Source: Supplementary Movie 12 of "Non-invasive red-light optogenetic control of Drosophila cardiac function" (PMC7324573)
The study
The authors express light-sensitive opsins in the Drosophila heart with the 24B-GAL4 driver, shine red light (617 nm LED) on intact animals, and film the heart by optical coherence microscopy (OCM), which is label-free.

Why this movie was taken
It belongs to a series in which the heart of an early pupa expressing halorhodopsin (NpHR), an opsin used elsewhere to inhibit neurons, is lit for 1, 2, 5, 10 or 20 s. Here the light lasts 2 s, after 5 s at rest; recording is about 60 s. Top: OCM cross-section in grey (brightness is back-reflected light, not a fluorescent marker); scale bars 20 µm. The printed "2 s" is the light duration, not a clock. Bottom: plot building up with time; black is "Dimension-Z" (µm), apparently heart diameter along the depth axis; the red box marks light on (its height is not a measurement); a small red mark appears to be the current point. Read time from the plot axis.2 s apart (inferred).

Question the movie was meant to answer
How does the heart beat before, during and after 2 s of red light?

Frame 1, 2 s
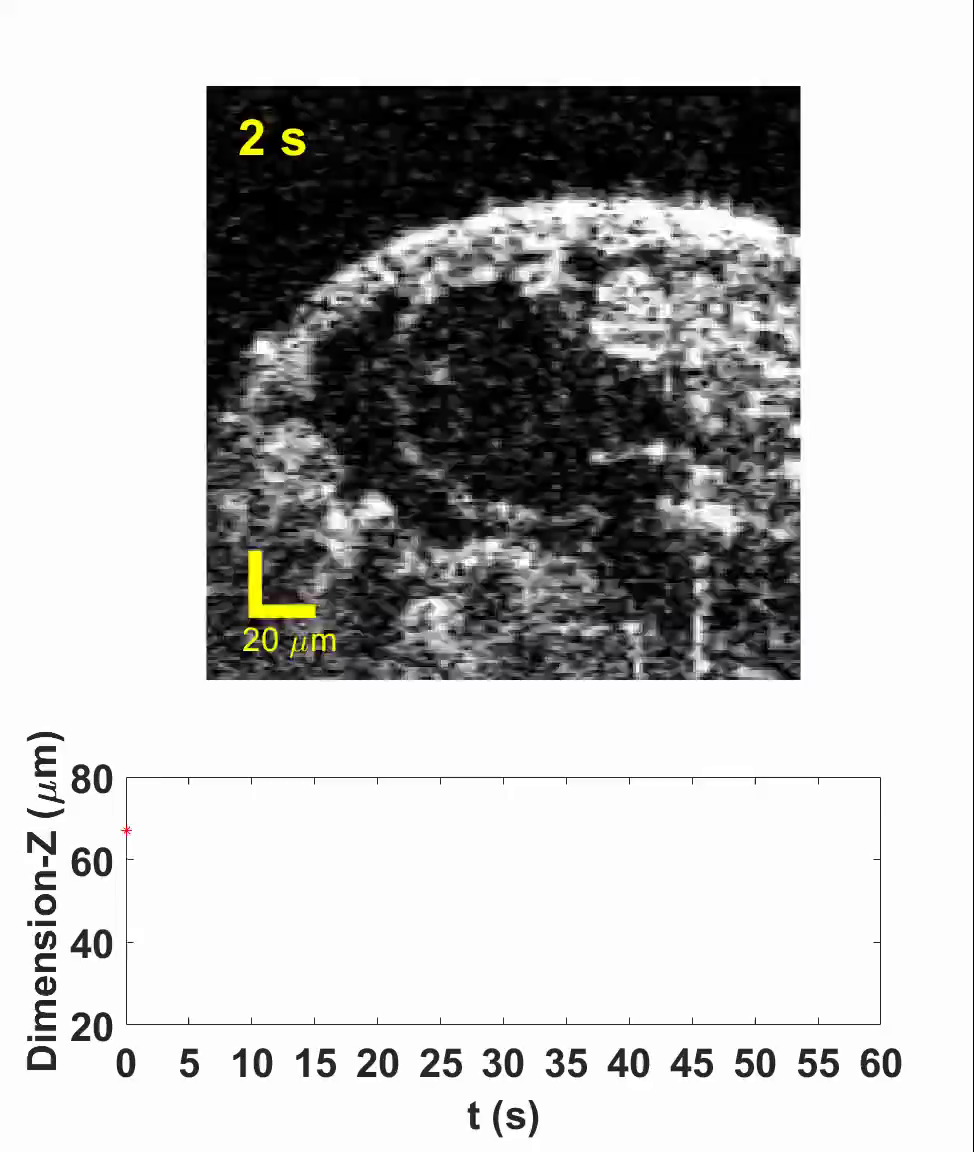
The heart of this early pupa is wide open and unlit at time zero, but one frame cannot place it in the beat cycle. The plot's first point puts its depth at about 67 µm. That matches the large dark lumen just under the bright dorsal body wall, dark because hemolymph scatters little light back. A thin, patchy rim around it is probably the heart wall, and the bright, grainy lobes alongside are probably fat body.

The fly heart is a dorsal tube of a single layer of cardiomyocytes that pumps hemolymph through an open circulation. From other work, its beat is myogenic: the muscle cells depolarize rhythmically, calcium enters and is released from internal stores, and myosin pulls the wall inward. The wall then relaxes and the tube refills.

24B-GAL4 drives NpHR broadly in mesoderm-derived muscle, including the heart. NpHR is a light-driven pump that carries chloride into the cell. In larvae carrying the same driver and pump, light hyperpolarized body wall and heart muscle, and bright light stopped the heart [PMC6789470]. Red light should therefore hold these cardiomyocytes below the threshold for contraction. If so, the heart should stay relaxed and wide during the 2 s pulse, then beat again once pumping stops. The first 5 s provide its resting rhythm for comparison.

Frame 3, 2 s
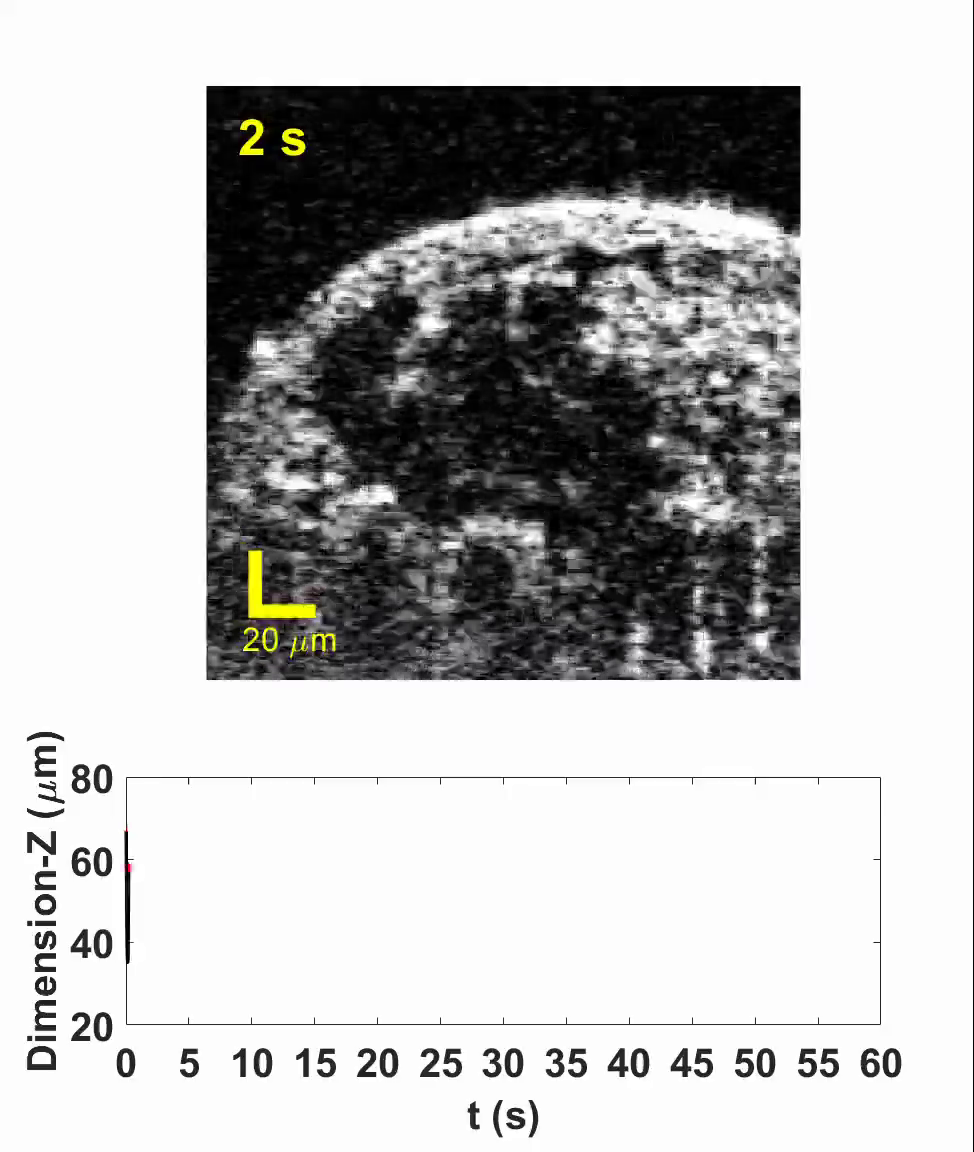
The heart has contracted hard and is already reopening, all within a few tenths of a second and in the dark. The depth trace falls from about 67 µm to about 35 µm, then returns to about 58 µm, so the tube lost roughly half its depth and has regained most of it. The narrow phase is known only from the plot. The cross-section shows the reopened stage, with the lumen broad again but its roof and side wall lying further inward than at the start.

Such a fast collapse fits cardiomyocytes shortening together as calcium activates myosin, which would push hemolymph along the tube. The reopening probably follows calcium clearance, with stretched matrix and, as known in other fly hearts, alary attachments pulling the wall outward.

Because the depth fell at once from its starting value, the first frame probably caught the heart just entering this contraction. With the light off, the stroke also shows that the opsin-expressing heart can contract strongly, though its rhythm cannot be judged yet.

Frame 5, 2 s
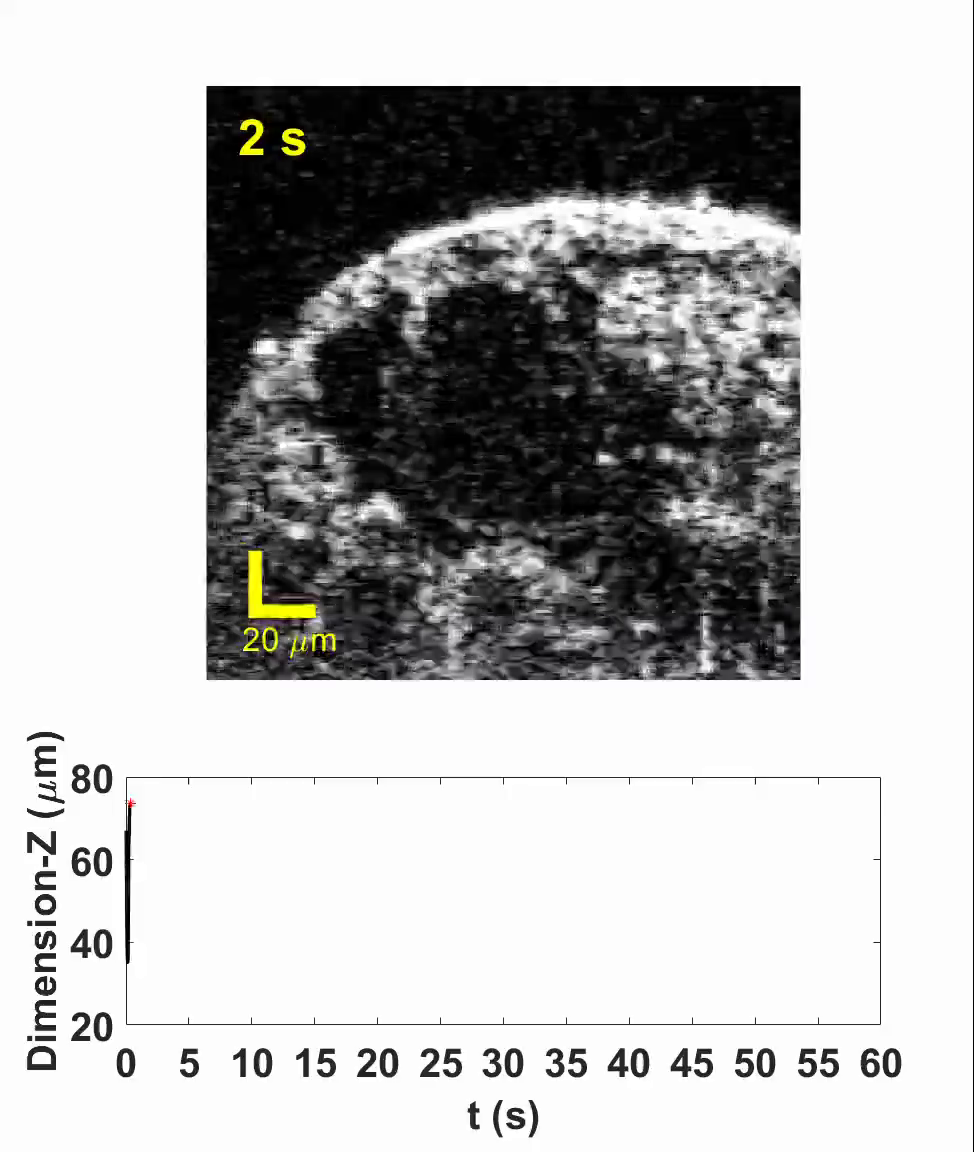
The heart has finished most of its refilling and is now wider than at the start, still in the dark. Its depth rises from about 58 to 74 µm in roughly 0.2 s, so the cardiomyocytes have let go of nearly all the tension that had narrowed the tube to about 35 µm. In the cross-section, the strand marking the side wall has faded and drawn outward, narrowing the dark gap beside it, which is probably hemolymph outside the heart. The lumen is now a broader, more uniform dark space as hemolymph probably re-enters through the ostia, the valved inlets known in fly hearts.

Depth roughly doubles between the narrow and wide states, giving a large unlit stroke to compare with the light pulse. Whether 74 µm is the true maximum needs further beats.

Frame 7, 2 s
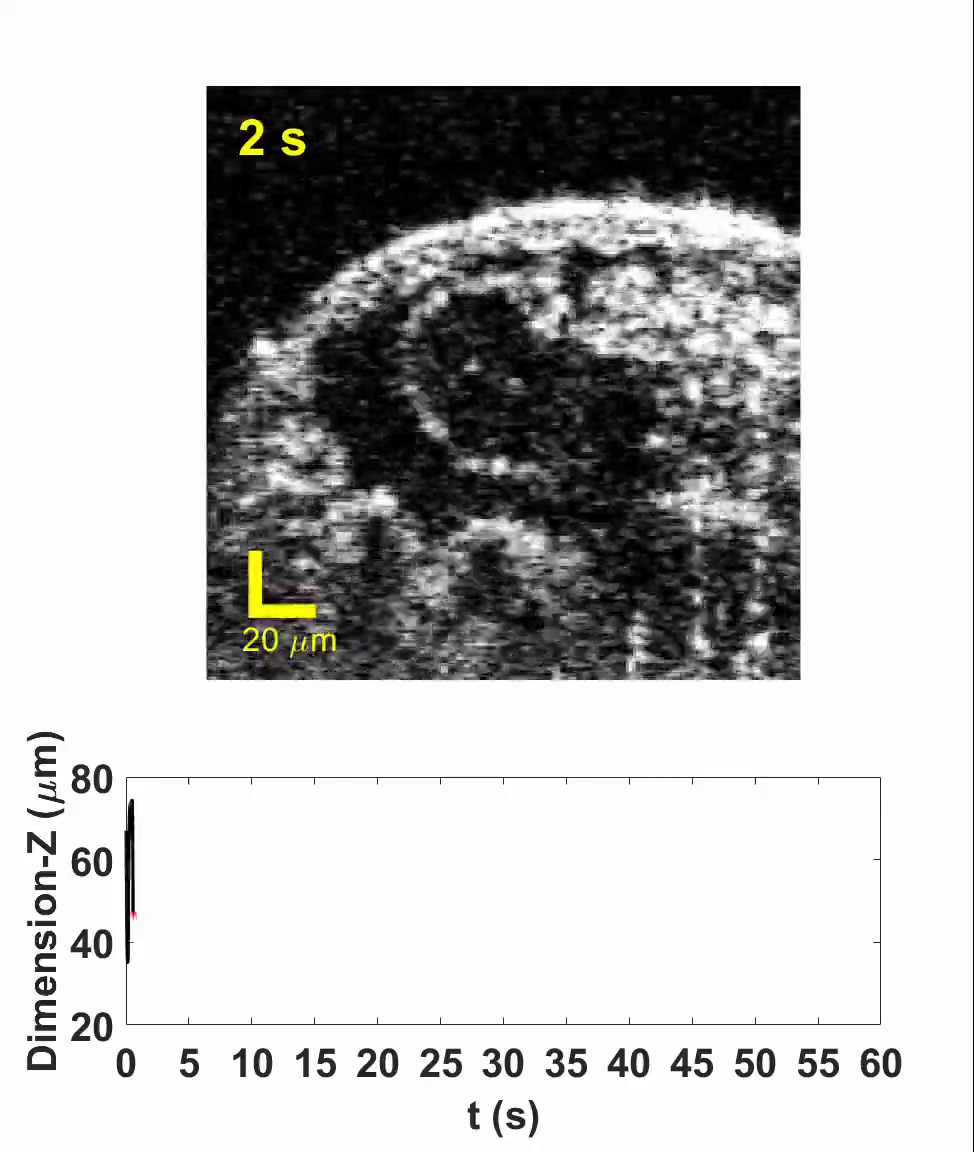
The heart has begun a second contraction, still unlit. Its depth peaks near 75 µm, then drops to about 47 µm within about 0.2 s as the cardiomyocytes shorten again, probably on a fresh wave of calcium entry and release. The floor has risen and the side wall has moved inward, so the wall now stands out as a curved rim around a smaller lumen. It probably scatters more light because the shortening cells thicken and gather. Only the far side, against the grainy tissue, stays hard to trace.

The dark space beside and below the heart widens as the wall withdraws, supporting the idea that it is hemolymph outside the tube. As hemolymph is ejected along the heart, fluid outside probably fills the space it gives up.

The trace is still falling and remains above the earlier 35 µm, so this stroke is probably unfinished. The two contractions lie roughly half a second apart, suggesting about 2 beats per second, though one interval cannot establish regularity.

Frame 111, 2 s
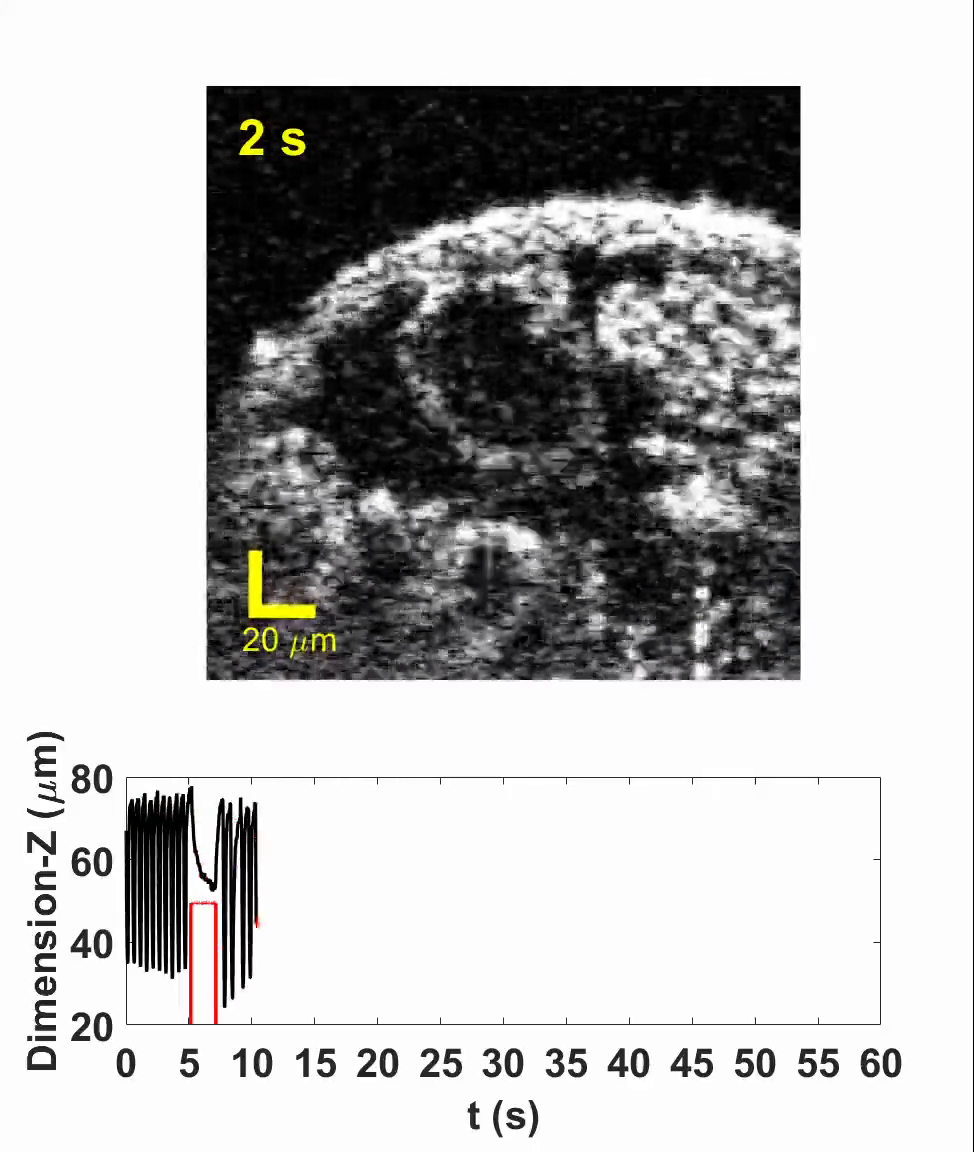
The heart stopped beating for the 2 s of light, flattened while it was stopped, and has since restarted with slower, deeper strokes. Before the light it contracted about twice per second, between roughly 75 and 33 µm. At light onset it was open at about 77 µm; no further beat followed, which fits NpHR holding the cardiomyocytes below threshold. Its depth then sank smoothly to about 53 µm, steeply at first, against my prediction that it would stay wide.

The stopped heart does not look like a contracting one. Its wall stays thin and its lumen about 60 µm across, whereas the beating heart at about 44 µm depth is a clear ring only some 40 µm across. The floor alone lifts by roughly 20 µm, leaving a dark space above the tissue beneath, while the body surface stays still. This points to lost outward pull rather than shortening of the heart wall. Alary muscles, which tie the heart to the body wall, may have been silenced too, since 24B-GAL4 acts broadly in muscle; cutting such muscles can collapse the heart in other insects [PMC10822924]. The grainy lobe, probably fat body, also settles away from the body wall, so the light probably relaxed tissue beyond the heart.

Once the light ended, the heart first reopened to about 74 µm, as if that pull had returned, then contracted to about 24 µm some 0.7 s after light-off. The next beats came 0.6-0.8 s apart and have already quickened to about 0.55 s as minima rise to about 31 µm. The deeper strokes perhaps reflect calcium stores refilled during the pause.

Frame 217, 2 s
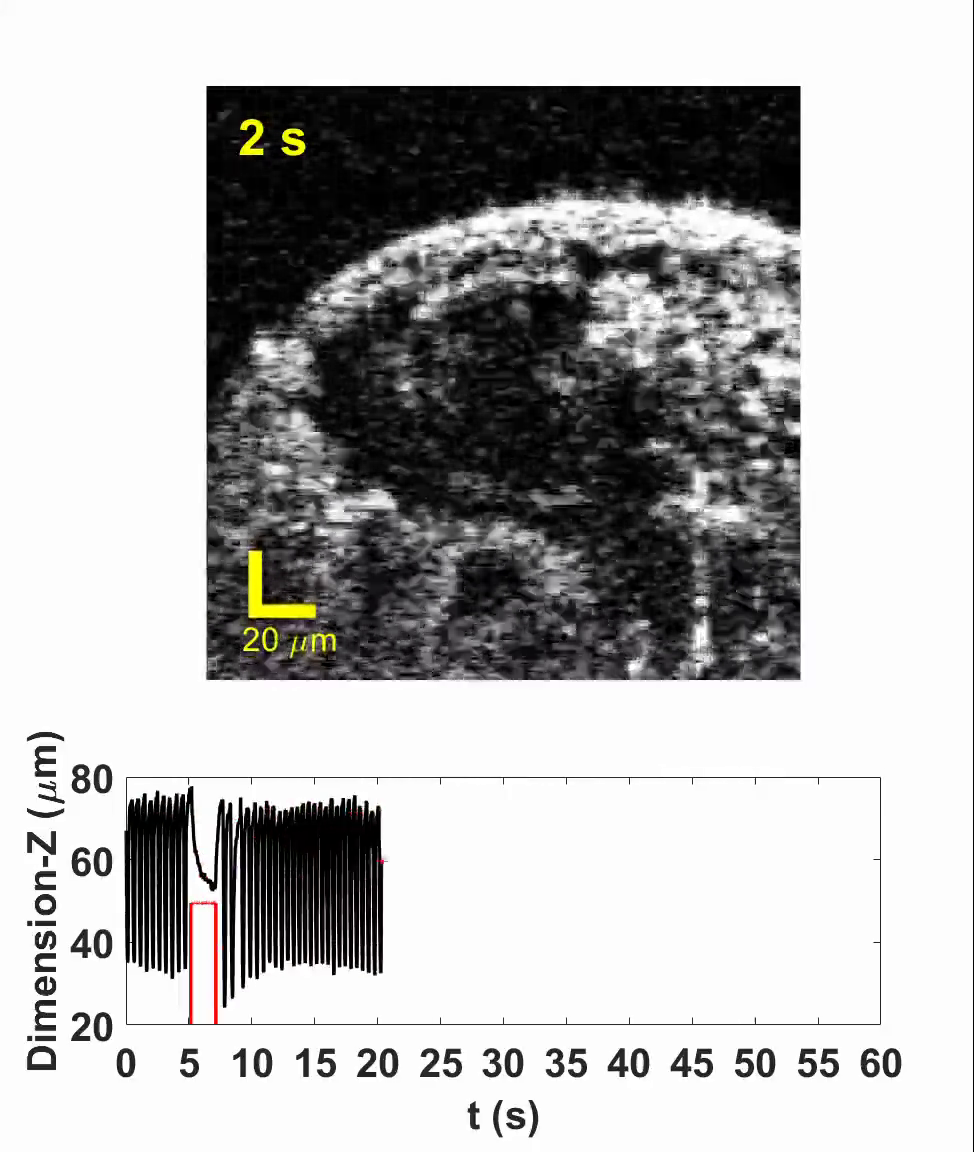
The heart regains its rhythm within 3-4 s of the light ending, then runs slightly fast for the rest of this interval. By about 10.5-11 s beats are again half a second apart, and by about 11.5 s minima have risen from the first post-light 24 µm to about 33-35 µm. From about 12 to 20 s the heart beats at about 2.2 per second, roughly 10% above its 2.0 per second before the light. Maxima stay near 72-75 µm, slightly below the 74-77 µm before light, so most of the stroke is restored. The latest beat bottomed near 33 µm and is now reopening through about 60 µm, with the wall rim faint and spread.

Strokes became shallower as the pauses between beats shortened. The deepest beats did not begin from a wider heart, which argues against extra filling and fits stronger or longer shortening, probably from calcium stores loaded during the arrest and then run down. The mild quickening could be a rebound of the pacemaker, or an effect of pumped-in chloride: in larval hearts chloride leaving the cell is depolarizing [PMC6789470]. Shorter filling time would also explain the slightly lower maxima. Either way, the 2 s arrest was reversible.

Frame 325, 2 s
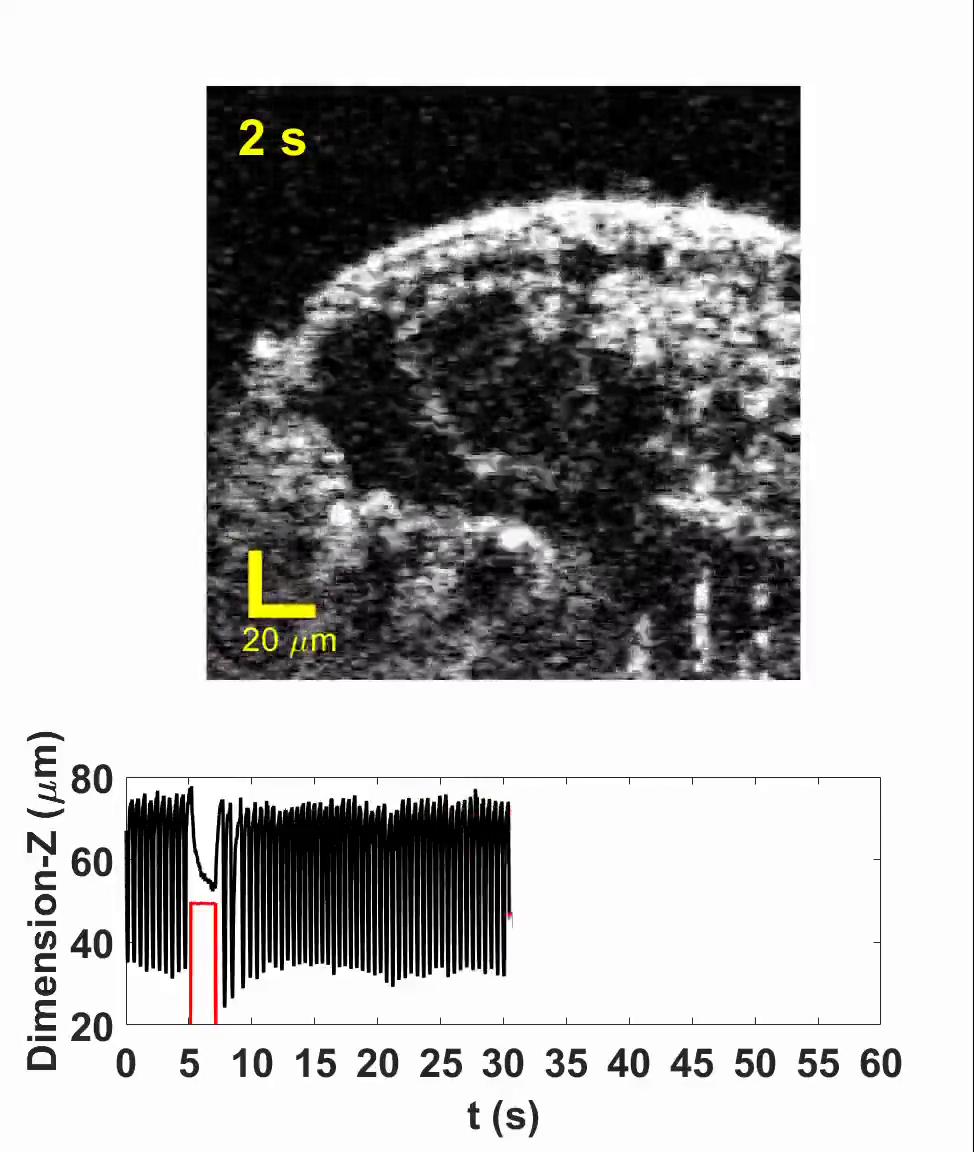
The heart keeps beating from about 20 to 30 s, with no further arrest in the dark, and its slight post-light quickening has eased. Beats are now roughly 0.49 s apart, about 2.04 per second and close to the rate before light, and most minima lie near 32-35 µm. Maxima, slightly low earlier, have crept back to about 74-76 µm, so relaxation is now as full as before the light. The latest beat runs from about 73 µm down to 32 µm and back to 72 µm, and the heart is contracting again through about 46 µm. The wall again draws into a ring, with a clear fluid space beside it.

A small disturbance near 21 s lowers the maxima to about 70 µm and deepens three or four successive minima to about 29-31 µm, then fades. The body surface and neighbouring lobes do not visibly shift with it, so movement of the animal is unlikely. Coming some 14 s after the light, it is probably spontaneous variation in pacemaking, muscle tone or calcium cycling rather than a delayed NpHR effect. The sustained rhythm suggests the chloride load and calcium imbalance have largely cleared.

